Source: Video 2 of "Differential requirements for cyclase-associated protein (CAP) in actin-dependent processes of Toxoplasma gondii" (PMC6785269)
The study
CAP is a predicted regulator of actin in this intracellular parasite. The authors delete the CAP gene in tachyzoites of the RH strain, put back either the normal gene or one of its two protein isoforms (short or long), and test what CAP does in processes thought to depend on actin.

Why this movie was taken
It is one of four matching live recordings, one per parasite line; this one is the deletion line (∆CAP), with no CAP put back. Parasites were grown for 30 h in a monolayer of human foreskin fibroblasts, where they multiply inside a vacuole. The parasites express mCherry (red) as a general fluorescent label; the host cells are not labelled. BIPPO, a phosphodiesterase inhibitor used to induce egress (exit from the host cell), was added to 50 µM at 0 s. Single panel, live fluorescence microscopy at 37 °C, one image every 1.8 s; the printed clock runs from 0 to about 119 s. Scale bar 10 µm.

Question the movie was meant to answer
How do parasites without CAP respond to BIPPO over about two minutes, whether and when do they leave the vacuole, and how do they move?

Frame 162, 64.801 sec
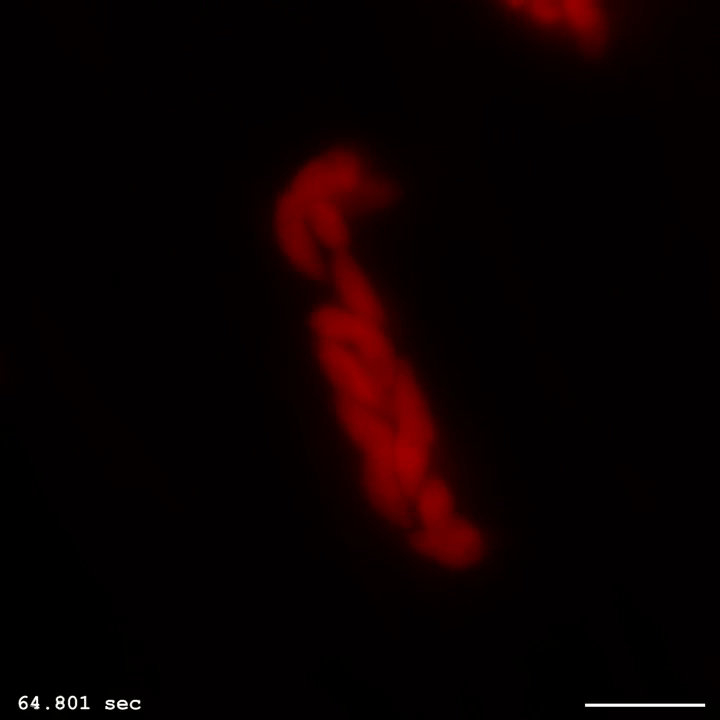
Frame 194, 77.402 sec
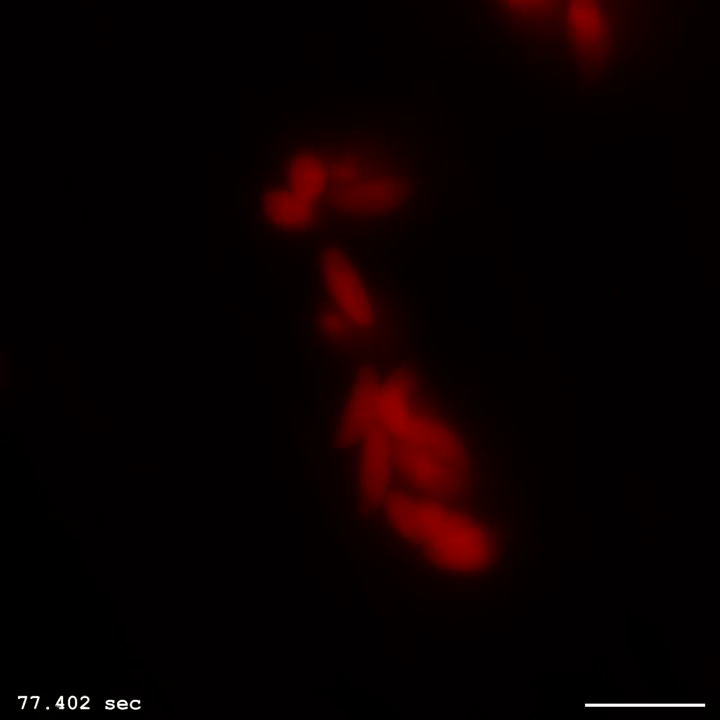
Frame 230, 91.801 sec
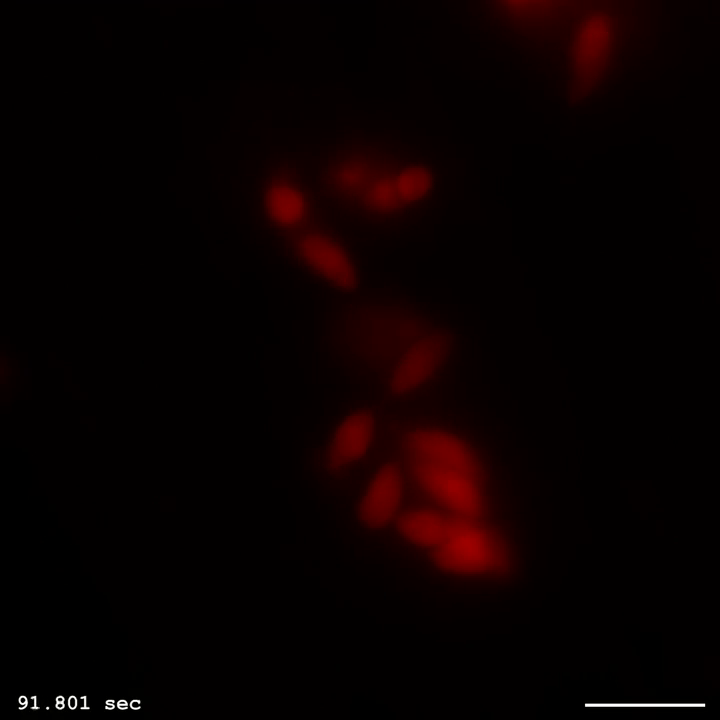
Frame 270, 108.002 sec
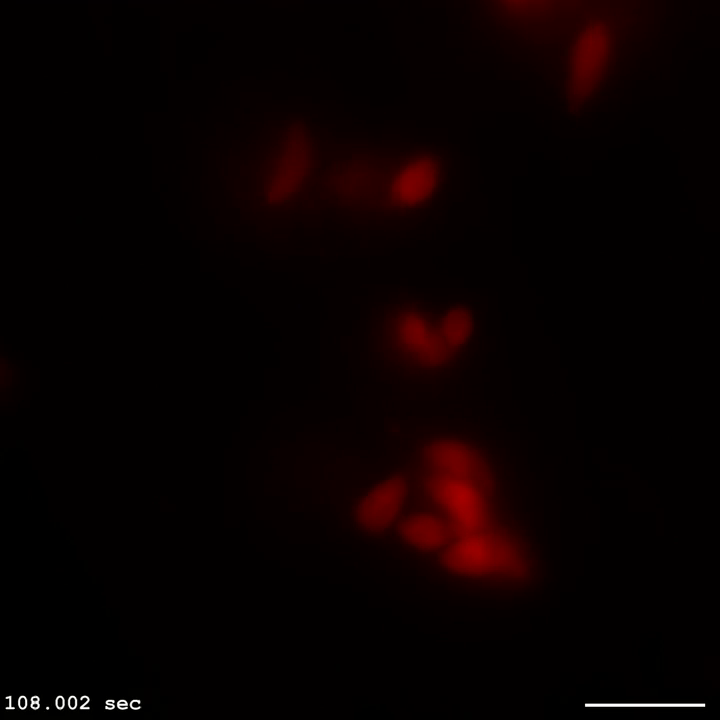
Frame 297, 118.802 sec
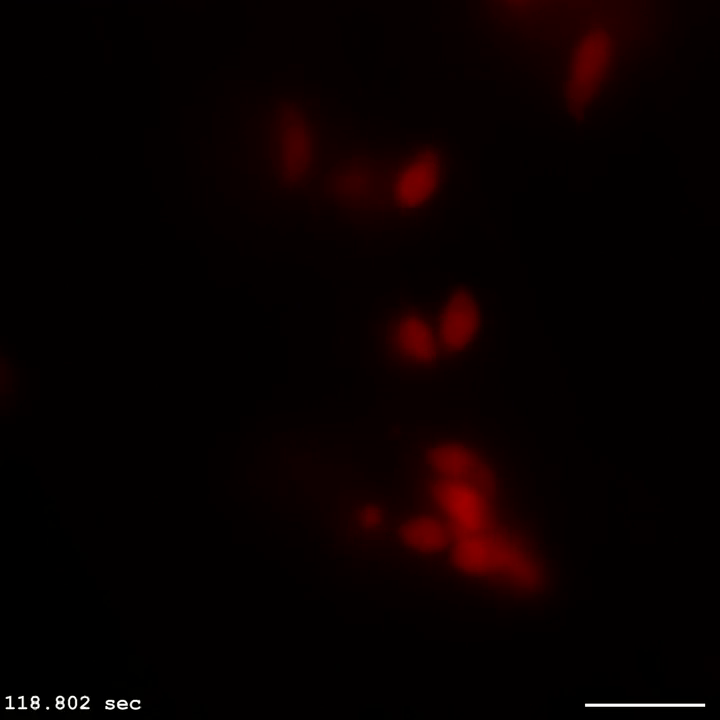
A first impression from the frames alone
The front lobe fills almost in place, and the waist seems to slide backward over the parasite. Seen: in both parasites the small front lobe grows as the rear shrinks, but its centre moves little. In the middle parasite, by rough contact-sheet estimate, the lobe lengthens from about 3 to 5 µm while its centre shifts under about 1 µm. The front edge moves forward, and until about 112 s the waist edge also seems to move rearward. The upper lobe likewise stays near its 84-90 s position. Inference: a parasite gliding through a fixed hole would carry its front away from a stationary waist. Here the opening itself may be pulled back over the cell, as if the adhesion-motor system drags a compliant membrane rearward, or the front may be anchored while the rear is drawn in. That would explain exit with little forward travel. It could be a general feature of egress or reflect weak traction without CAP. Vertical tilt could mimic it.

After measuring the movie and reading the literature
Exiting parasites refill beyond a nearly still pinch
In four of the four pinched parasites that were visibly advancing out of the host cell, the outer part swelled while its middle hardly moved and the pinch drifted back 0.3 to 0.8 micrometres, including one parasite with the CAP protein restored, but a nearly fixed hole crossed by a parasite tilting upward could give much of this appearance.

The deciding test, labelled membranes in 3D, cannot be run here: what follows concerns a waist seen in cytoplasmic mCherry, not a proven hole.

Tachyzoites leaving a host cell are often pinched into a dumbbell whose front lobe grows as the rear empties. The reader noticed two parasites lacking CAP in which the lobe fills almost in place while the waist seems to slip backward.

The description holds in both (2 of 2). In the upper parasite (81.0-93.6 s) the front advances 1.13 µm and the waist moves back 0.54 µm; in the middle one (100.8-113.4 s) 1.21 and 0.75 µm. Lobes double in length while their centres shift 0.2-0.3 µm. Signal around the upper parasite is conserved as its lobe brightens, so material crosses the waist. Yet about two thirds of the lengthening is forward, and late on the waist stands still while the front continues.

Five pinched cells were measured across four movies. The four that advanced all show rearward drift, including one with CAP restored (front +0.58, waist -0.79 µm) and one with short CAP (+1.00, -0.33 µm). So missing CAP is not required, though one cell per line cannot compare degree. Two results count against a simple steady slip: debris in Video 1 moves the same way, which would cut its drift to about 0.5 µm, and in Video 3 the tracked waist earlier goes forward or jumps. The long-CAP cell does not advance.

Cause is untested. The finished upper lobe is short and bright (4.5 x 3.0 µm against 6.7 x 2.75 µm for a flat parasite), suggesting it stands at about 48°. A model with a strictly fixed hole then gives an apparent backward shift of 0.42 µm, or about 0.66 µm if tilt grows. That covers much of the measured shift but not all: it falls short of 0.75 µm and of the raw values (0.71, 0.91 µm), and tilt was estimated in one cell only. I favour a nearly fixed opening with tilt (57%), true slip 27%, local retraction 13%, blur 3%.

Of the source paper's figures I opened Figure 4, which holds the egress assay; it and the text report delayed egress and less movement away, not this. The nearest paper, on entry, shows both behaviours with labelled junctions: usually static, but travelling backward over the parasite when progress is blocked. A constriction fixed in the matrix is known for parasites moving in gel. What would be new is only the setting, egress; I found no such report in ten title-and-abstract searches.

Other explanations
1. Partial rearward slip of the opening over the parasite, as in junction capping at entry: about 27%. For: on both flanks in Video 2; larger than the tilt model in the middle parasite; capping is proven at entry. Against: most of the shift is reproduced by a fixed hole with tilt; the forward jump of the waist in Video 3; no rim is labelled.
2. Local retraction of the host cell or vacuole: about 13%. For: the Video 1 dot moves in the waist's direction. Against in Video 2: the dot is still, but several µm from both parasites.
3. Blur alone: about 3%. Fixed-waist 2D models with equal blur and touching lobes shift under 0.1 µm; strong focus swap gives about 0.5 µm, and overlapping lobes vary by up to 0.8 µm in either direction. Upper lobe sharpness is steady (0.9-1.2 µm); the middle lobe could not be judged.
4. Weak traction without CAP: not needed, since 1 CAP-restored and 1 short-CAP parasite show the drift; one cell per line cannot exclude a difference in degree.
5. Stage drift, bleaching or repeated frames: not the cause in Video 2, except that the dot check is weak before about 97 s, the upper parasite's window.

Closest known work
Nearest, PMC4316648 (opened): tachyzoites entering cells. Most pass a static junction; when forward motion is hindered the junction and host membrane travel backward over the parasite ('capped'). Same geometry and the reader's mechanism, shown with labelled RON2 and membrane. Left as new: only the setting, exit, and there only an unlabelled waist.
PMC9839348 (opened): a constriction fixed in the matrix through which parasites pass; matrix, not egress.
PMC5101828 (opened): static or capped junctions and strong pinching; entry only.
PMC6893294 (opened): body and nucleus constricted at the entry junction.
PMC6372287 (opened): passages read do not describe waist movement at egress.
PMC6148197 (Babesia egress video; not opened, opening of abstract only).

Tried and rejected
Intensity-only rear edge and automatic transverse width were unusable because neighbours overlap. A first deconvolution run failed, rerun in a check. Deepest-minimum tracking jumped to a neighbouring cell in the upper Video 2 parasite (after 97.2 s, and raw after 93.6 s) and in several Video 1 images; not used. Middle-parasite edge widths before 115 s were contaminated. The claim that Video 1 shows the effect most strongly was dropped after allowing for debris movement.

